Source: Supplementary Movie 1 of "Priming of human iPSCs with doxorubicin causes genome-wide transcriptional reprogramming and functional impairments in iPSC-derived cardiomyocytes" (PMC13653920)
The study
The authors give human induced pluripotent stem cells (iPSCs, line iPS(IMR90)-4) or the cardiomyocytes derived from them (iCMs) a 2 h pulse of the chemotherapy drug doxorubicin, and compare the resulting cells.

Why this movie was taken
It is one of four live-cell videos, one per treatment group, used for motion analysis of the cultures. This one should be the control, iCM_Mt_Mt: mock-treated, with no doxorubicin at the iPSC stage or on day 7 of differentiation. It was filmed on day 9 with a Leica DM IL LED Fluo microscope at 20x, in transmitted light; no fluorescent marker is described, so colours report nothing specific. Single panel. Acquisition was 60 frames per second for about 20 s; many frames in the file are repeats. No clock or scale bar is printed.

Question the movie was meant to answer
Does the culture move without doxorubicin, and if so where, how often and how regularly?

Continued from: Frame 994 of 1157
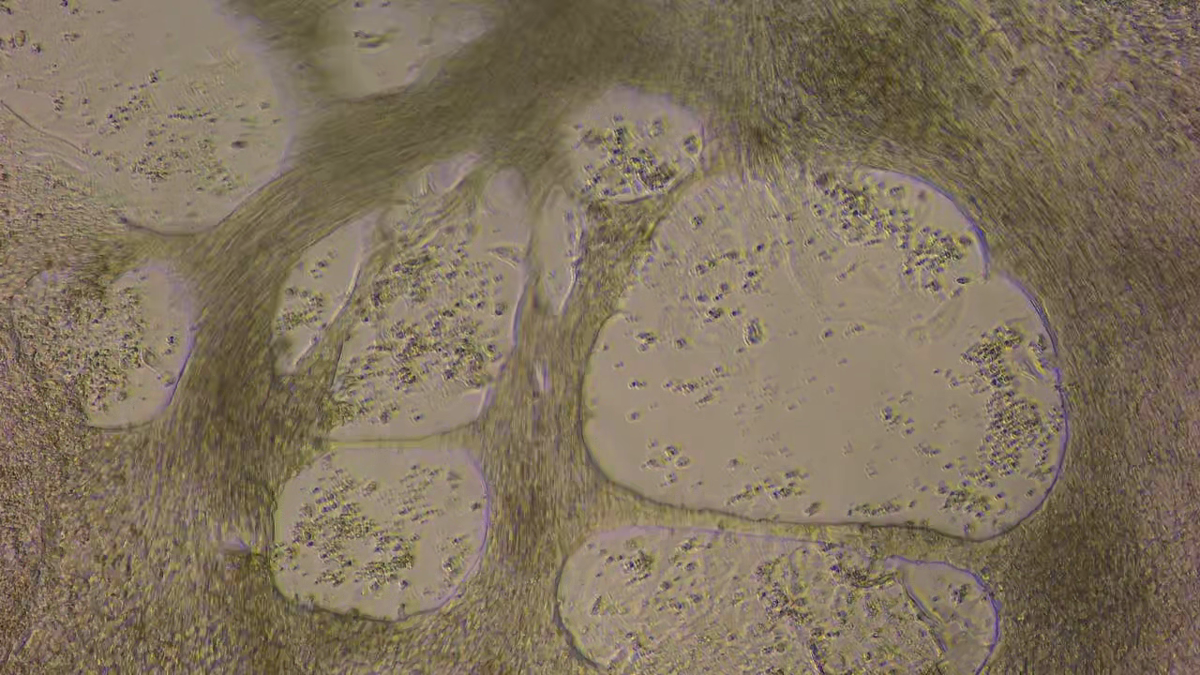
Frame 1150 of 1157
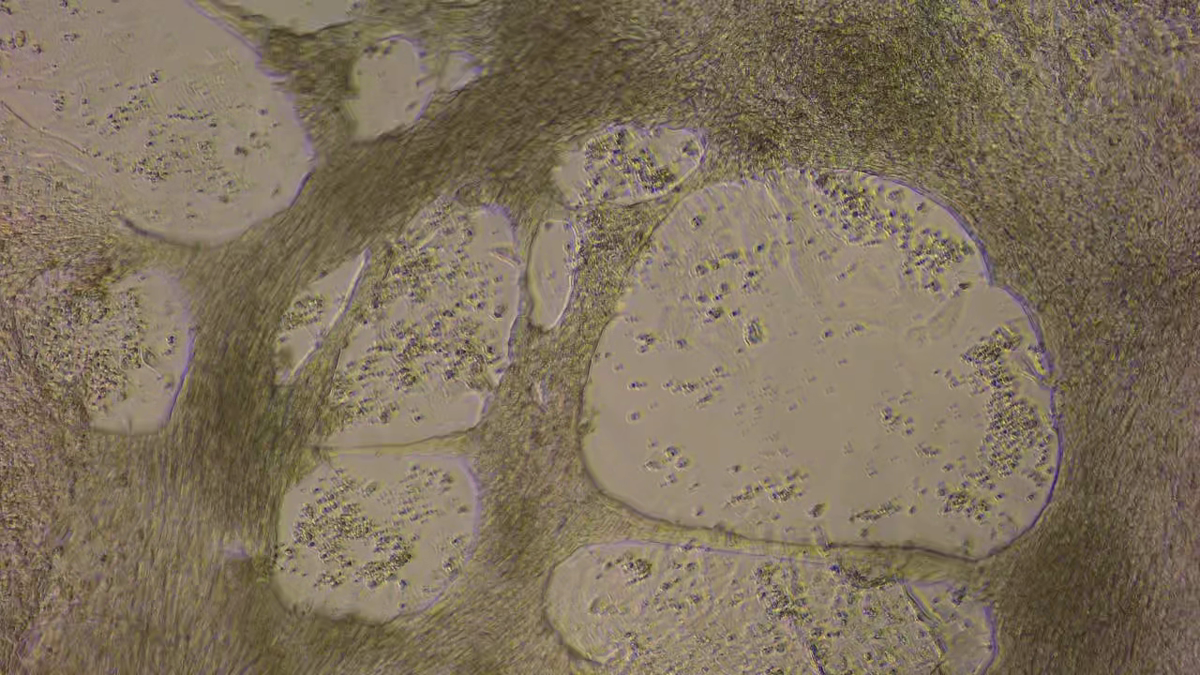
The cardiomyocyte network is close to peak contraction in another beat. The upper band has just swung down over the neighbouring openings, flattening the one beside the largest opening, and the strand below the largest opening has shifted outward. Grain is returning in the upper band and the tissue at the top right, while the left bridges and the lower-left sheet still streak on their way down, so the lower left reaches its extreme last. That keeps the order seen at the start of each beat.

Before this beat every region turned crisp in its raised position. The right-hand sheet and the lower tissue were then almost still, while the upper band went on creeping upward until the next lift. The lower tissue therefore does rest between beats, which supports reading the lift and fast downswing as contraction. Calcium release can develop force quickly, whereas slower calcium clearance probably limits the return.

Three more beats have followed the lift at frame 994, averaging about 0.77 s, or 78 per minute by file time. This presumed control beats repeatedly across the field to the end, with no loss of stroke and no visible tearing or weakening.

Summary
This sheet of iPSC-derived cardiomyocytes behaves as a mechanically linked, spontaneously beating network. From other heart cultures, pacemaker-like cells probably trigger action potentials that spread through gap junctions, and calcium then drives actomyosin shortening. None of these signals was imaged.

Over about 19 s the tissue repeats one loop. The whole field lifts (frames 3 and 238), and the upper band swings down within about 0.1-0.2 s (frames 10 and 1150). It stays low briefly, then returns over roughly 0.4 s, still creeping up when other regions are nearly still (frames 34 and 802). I read the lift and downswing as contraction and the return as relaxation. At the low extreme the lower-left and lower-right sheets are about 5-6% smaller in area than at rest, which supports that reading.

The tissue makes 26 beats, averaging about 0.75 s, or near 80 per minute by file time. Stroke size at the end is within a few per cent of that at the start in the large moving regions, and bridges and openings stay intact, so neither fatigue nor tearing is evident.

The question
The movie clearly shows that this culture beats. Movement reaches the sheets, bridges and strands across the field and is largest in the upper band (compare frames 1, 34, 238 and 1150). Local shrinkage makes the lower sheets, and less certainly part of the band, likely sites of active shortening; the top-right tissue is stretched by about 3% at the same moment. Other regions may be pulled.

The beat is very regular. File intervals range from about 0.6 to 0.85 s, but the file holds images unevenly and appears to skip six. Counted in distinct images, successive beats vary by only about 1-2%, the largest departure being about 4%, with no pause or missed beat. This assumes that the camera took images evenly, and the absolute rate still depends on the file's clock. With only about six images per beat, finer irregularities cannot be judged. The control identity is inferred, and one movie cannot show what doxorubicin changes.

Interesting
1. Each beat starts in the tissue at the top, including the upper band, reaches the right-hand sheet, bridges and strand about 0.05-0.08 s later, and the lower-left sheet last, about 0.1 s after the band (frames 43, 412, 994 and 1150). I am fairly sure of the order. Action potentials cross other iPSC-cardiomyocyte monolayers at about 9-11 cm/s [PMC7844414], so they would need only about 0.01 s for a field probably a millimetre wide or less. Unless conduction is unusually slow at day 9, mechanical pull or uneven coupling from excitation to contraction is the likelier cause; in other sheets, contraction order need not follow excitation order [PMC7511828]. Voltage or calcium imaging, with and without a myosin inhibitor such as blebbistatin, would separate these.

2. At frame 1150 the largest opening's lower margin moves outward while its right margin moves inward. With the lower sheets shrinking and the top-right tissue stretching, stronger muscle may be stretching weaker or non-muscle tissue. The uneven strain is measurable, but its cellular basis is a guess. Strain maps matched to troponin and fibroblast staining could test it.

3. The upper band slides over fixed bodies on the dish, so it is probably weakly anchored. Smooth, rounded margins suggest that tension also shaped the openings, though none formed here. I am moderately confident about the anchorage and less so about the origin. Vinculin staining, laser cutting and filming from earlier days would help.

